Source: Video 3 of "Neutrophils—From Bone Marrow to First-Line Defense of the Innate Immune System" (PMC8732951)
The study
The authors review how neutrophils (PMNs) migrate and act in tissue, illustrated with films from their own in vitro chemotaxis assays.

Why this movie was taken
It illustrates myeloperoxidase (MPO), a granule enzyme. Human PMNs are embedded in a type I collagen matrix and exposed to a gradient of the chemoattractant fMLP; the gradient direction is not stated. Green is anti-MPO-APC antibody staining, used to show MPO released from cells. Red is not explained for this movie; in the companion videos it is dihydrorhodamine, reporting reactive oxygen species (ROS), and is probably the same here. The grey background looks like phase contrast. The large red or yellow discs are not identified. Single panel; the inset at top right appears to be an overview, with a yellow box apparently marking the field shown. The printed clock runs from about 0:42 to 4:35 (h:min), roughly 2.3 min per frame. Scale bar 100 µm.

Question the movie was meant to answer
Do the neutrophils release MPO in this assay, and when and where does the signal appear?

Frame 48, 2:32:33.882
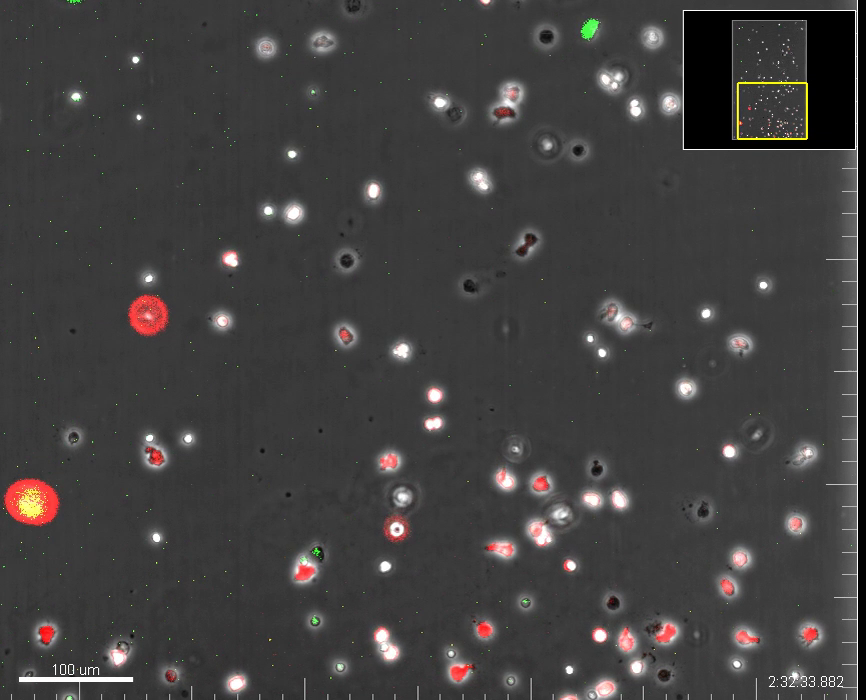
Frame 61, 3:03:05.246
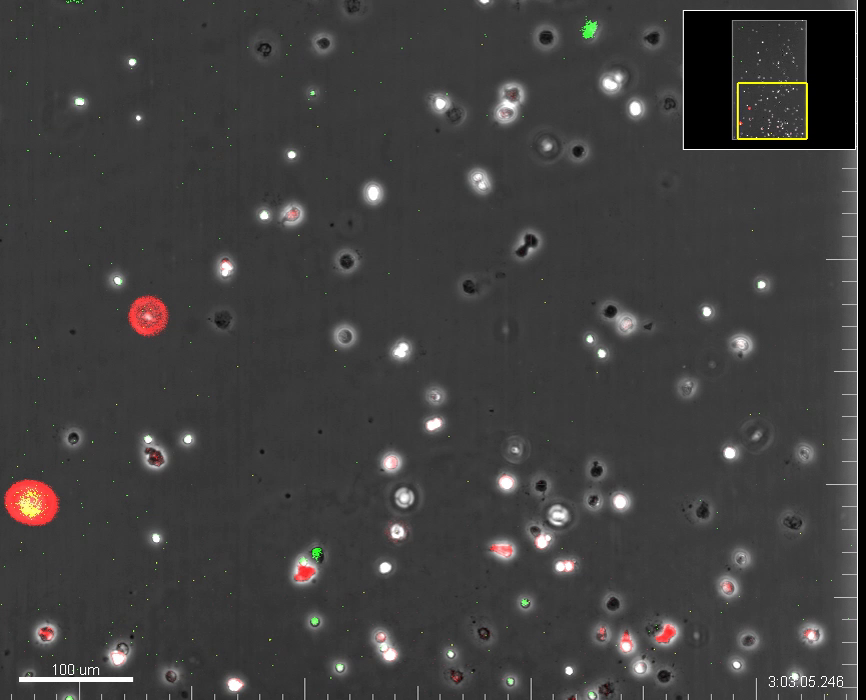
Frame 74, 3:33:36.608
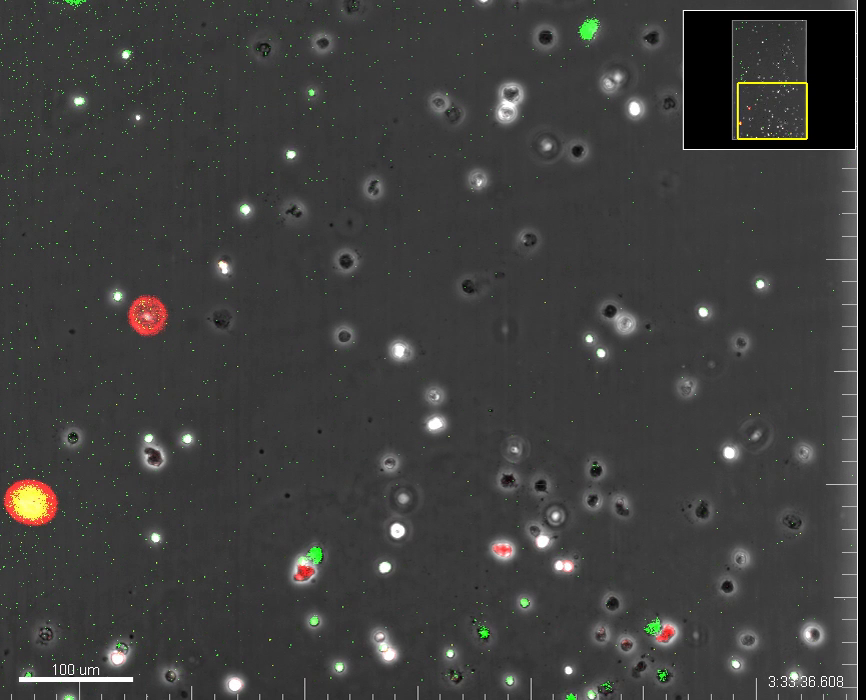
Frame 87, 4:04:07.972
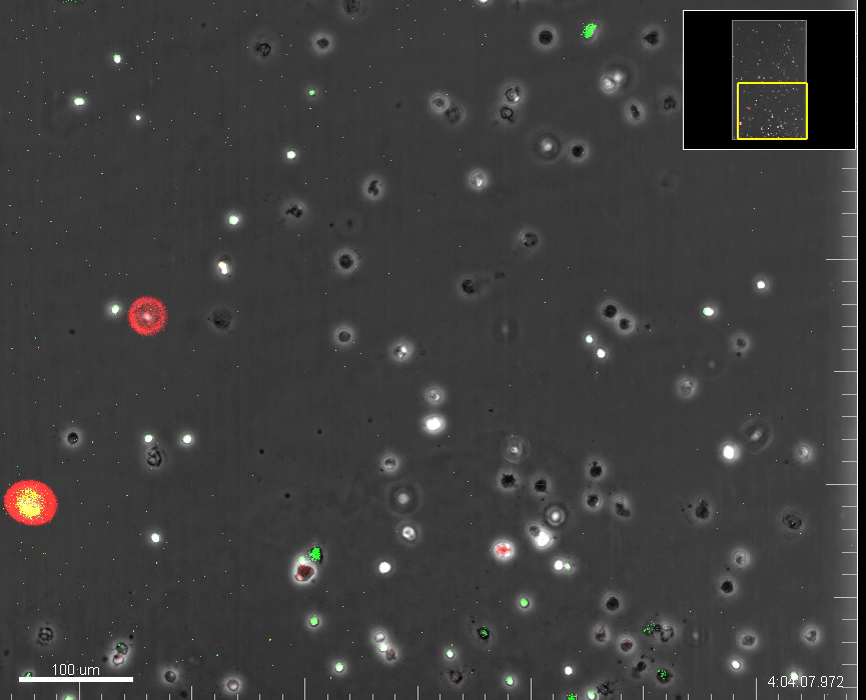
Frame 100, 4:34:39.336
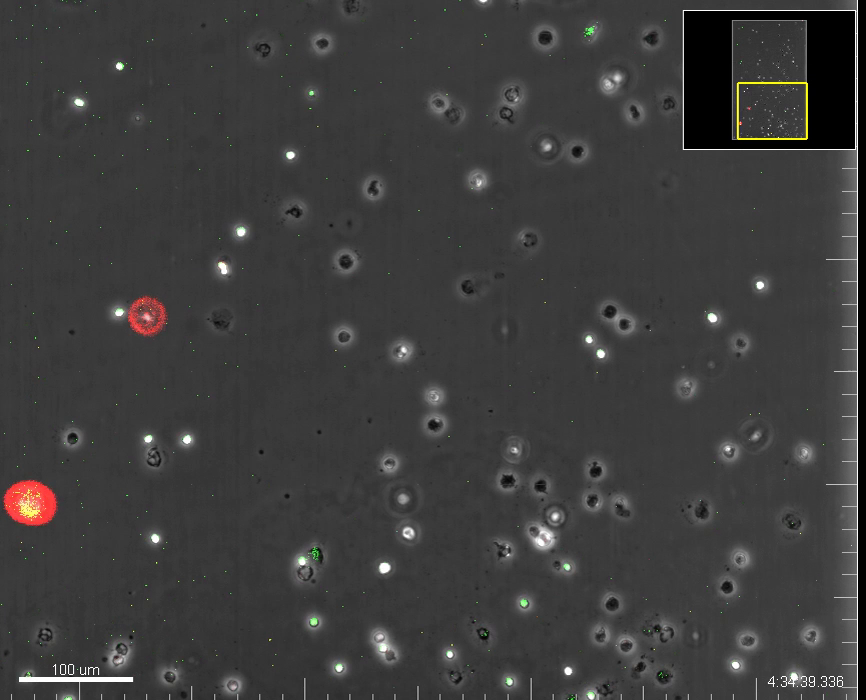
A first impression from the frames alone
Cells touching MPO-exposing corpses are among the last to keep strong oxidised probe. Seen: most flattened neutrophils have lost most of their probable dihydrorhodamine signal by about 2:30-3:00. The cell beside the lower-left corpse stays strong well past 3:30 and collapses only at about 4:20. The cell beside the lower-right corpse stays bright to about 3:54 and darkens near 4:04. Established: peroxidases such as MPO help hydrogen peroxide oxidise dihydrorhodamine, and neutrophils can take up dead cells. Inference: the corpse may supply MPO that raises probe oxidation in its neighbour, or contact or uptake may delay death. One probe-bright cell below the central cluster lasts almost as long without a labelled neighbour, so with two pairs this may be chance.

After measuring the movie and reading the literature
Late-glowing cells beside dead ones: probably chance
In one film, 2 of the 3 neutrophils that keep strong oxidant-probe signal longest touch dead cells staining for myeloperoxidase, but both were already bright and paired before the stain appeared, the third has no stained neighbour, and two cells cannot be told from chance and survivor selection.

As neutrophils in this gel flatten, oxidise the red probe and burst, most lose their red by about 2:45. The first reader noticed that two cells still red near 3:50 each touch a dead cell carrying anti-MPO stain. That is correct: 2 of the 3 latest cells among 42 tracked. The median half-loss is frame 52; the two contact cells reach it at 80, and the third, below the central cluster with no stained neighbour, at 81.

The tests that would decide the cause, an MPO inhibitor, a peroxidase-independent probe and many pairs, cannot be run here, and my comparison with unstained corpses failed its control. What remains does not support the explanation. Each pair began as two living red neighbours. The lower-left partner lysed at frames 31-32 and stained from about 41; the lower-right partner lysed at 41-42 and was barely stained until about 68, as the whole green channel brightened. Both survivors were already bright. The lower-left one did gain about 20% red across stain onset, but cells without a stained neighbour showed similar rises, and red in both survivors fell while stain was highest. Display saturation could hide more.

Could touching a corpse delay death instead? The chance of two random cells lasting as long is 0.0035 among all cells, but 0.055 among equally bright starters and 0.083 among cells still red when the second corpse becomes visible. The last comparison matters most, because a survivor beside a labelled corpse must already have survived. Against my reading, a weaker contact cell at far lower left is also late, and half-loss correlates with closeness to stain in the lower field (rho -0.53), a group partly made of cells that stained themselves.

The companion films do not help. In Video 5 the one cell touching a dead partner bursts before two isolated cells, though it kept more of its red until then. In Video 2 one cell beside a DAPI-positive corpse loses visible red at an ordinary time, while the longest red belongs to two living cells touching each other. Neither shows MPO, and Video 2 is probably the same gel, so these are weak tests.

The source review says nothing of neighbours in its text or Figure 7. Published work points both ways: MPO is reported to delay apoptosis, though knockout shows no viability effect, while NETs raise the burst but lower viability. My verdict is a real coincidence of two cells, best explained by chance and survivor selection.

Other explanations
1. MPO from the corpse raises probe oxidation in the neighbour (about 4%). For: LL summed red rises 35k to 42k and its 90th percentile 177 to 207 over frames 37-58, spanning green onset; LR's 90th percentile rises 162 to 202 over frames 49-70; free MPO is reported to bind CD11b and trigger ROS (PMC8093447). Against: the LR rise is mostly before its corpse is visibly labelled; similar rises occur in cells with no labelled corpse (46,632: 211 to 232, frames 30-49; central cell: 132 to 164, frames 58-79); there is no abrupt step; red falls in both survivors while green is highest, about frames 70-82 (all). Caveat: 43-59% of their red pixels have the red channel at display ceiling at frames 43-55, so a larger rise could be hidden. Needs an MPO inhibitor; cannot be run.

2. Contact, uptake or corpse-bound MPO delays the neighbour's death (about 8%). For: timing of 2 cells, plus 1 weak case; reported delay of apoptosis by MPO (El Kebir 2008, only as cited in PMC8093447). Against: Video 5 contact cell, central cell, no engulfment seen, NETs reported to lower neutrophil viability. Not excluded.

3. Display or optics as the main cause (about 8%). For: phase-white saturation hides red in rounded cells; the control disc falls 162 to 90; green surges at frames 66-76. Against: the phase bodies of the survivors also stay intact late.

4. Bleed of red light between corpse and survivor: not supported; the LR and LL partners lose most red within frames of lysis while the survivors keep theirs.

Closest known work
Nearest opened: PMC8093447 (passages). It states that free MPO can bind CD11b and trigger ROS, cites El Kebir 2008 that MPO delays neutrophil apoptosis, and itself finds that MPO knockout does not alter neutrophil viability. Same idea; differs in testing MPO as a whole-population factor in mouse cells, not a touching corpse. Left as new: only a two-cell spatial coincidence in a 3D gel, which is not an established effect.

PMC8589351 (opened, passages): the same group's assay with 1 uM DHR, DAPI and 0.5 ug/ml anti-MPO-APC. Same system; no per-neighbour analysis in the passages I saw; its figures were not opened.

PMC7863477 (opened, passages): isolated NETs raised DHR burst in PMA-stimulated neutrophils but lowered viability (55% and 46% against 71%). Agrees with more probe, disagrees with longer life.

PMC10980821 (abstract only): NETotic neutrophils induce secondary NETosis in naive ones, the opposite direction.

PMC1716176 and PMC10787834 (abstracts only): neutrophils take up dead neutrophils.

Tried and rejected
- First tracking script returned nothing; rewritten in a check.
- Automatic search for red cells touching any lysed (phase-dark) neighbour failed its positive control: it did not flag LL or LR. I discard that null, so labelled and unlabelled corpses have not been compared.
- Rank correlation of last-red frame with distance to green (rho -0.44, p 0.004, all 42; -0.26, p 0.16, lower 30) and of half-loss with distance in the lower field (rho -0.53, p 0.002) run in favour of the finding. I do not rely on them: last-red frame correlates 0.85 with initial brightness and 0.38 with position, and the near-green group includes cells that later became green themselves.
- Videos 6 and 7 have little red or are edited montages; Video 4 appears to be the Video 2 field with a zoom, so not an independent repeat.
- Frame-to-frame differences show no obvious cut.

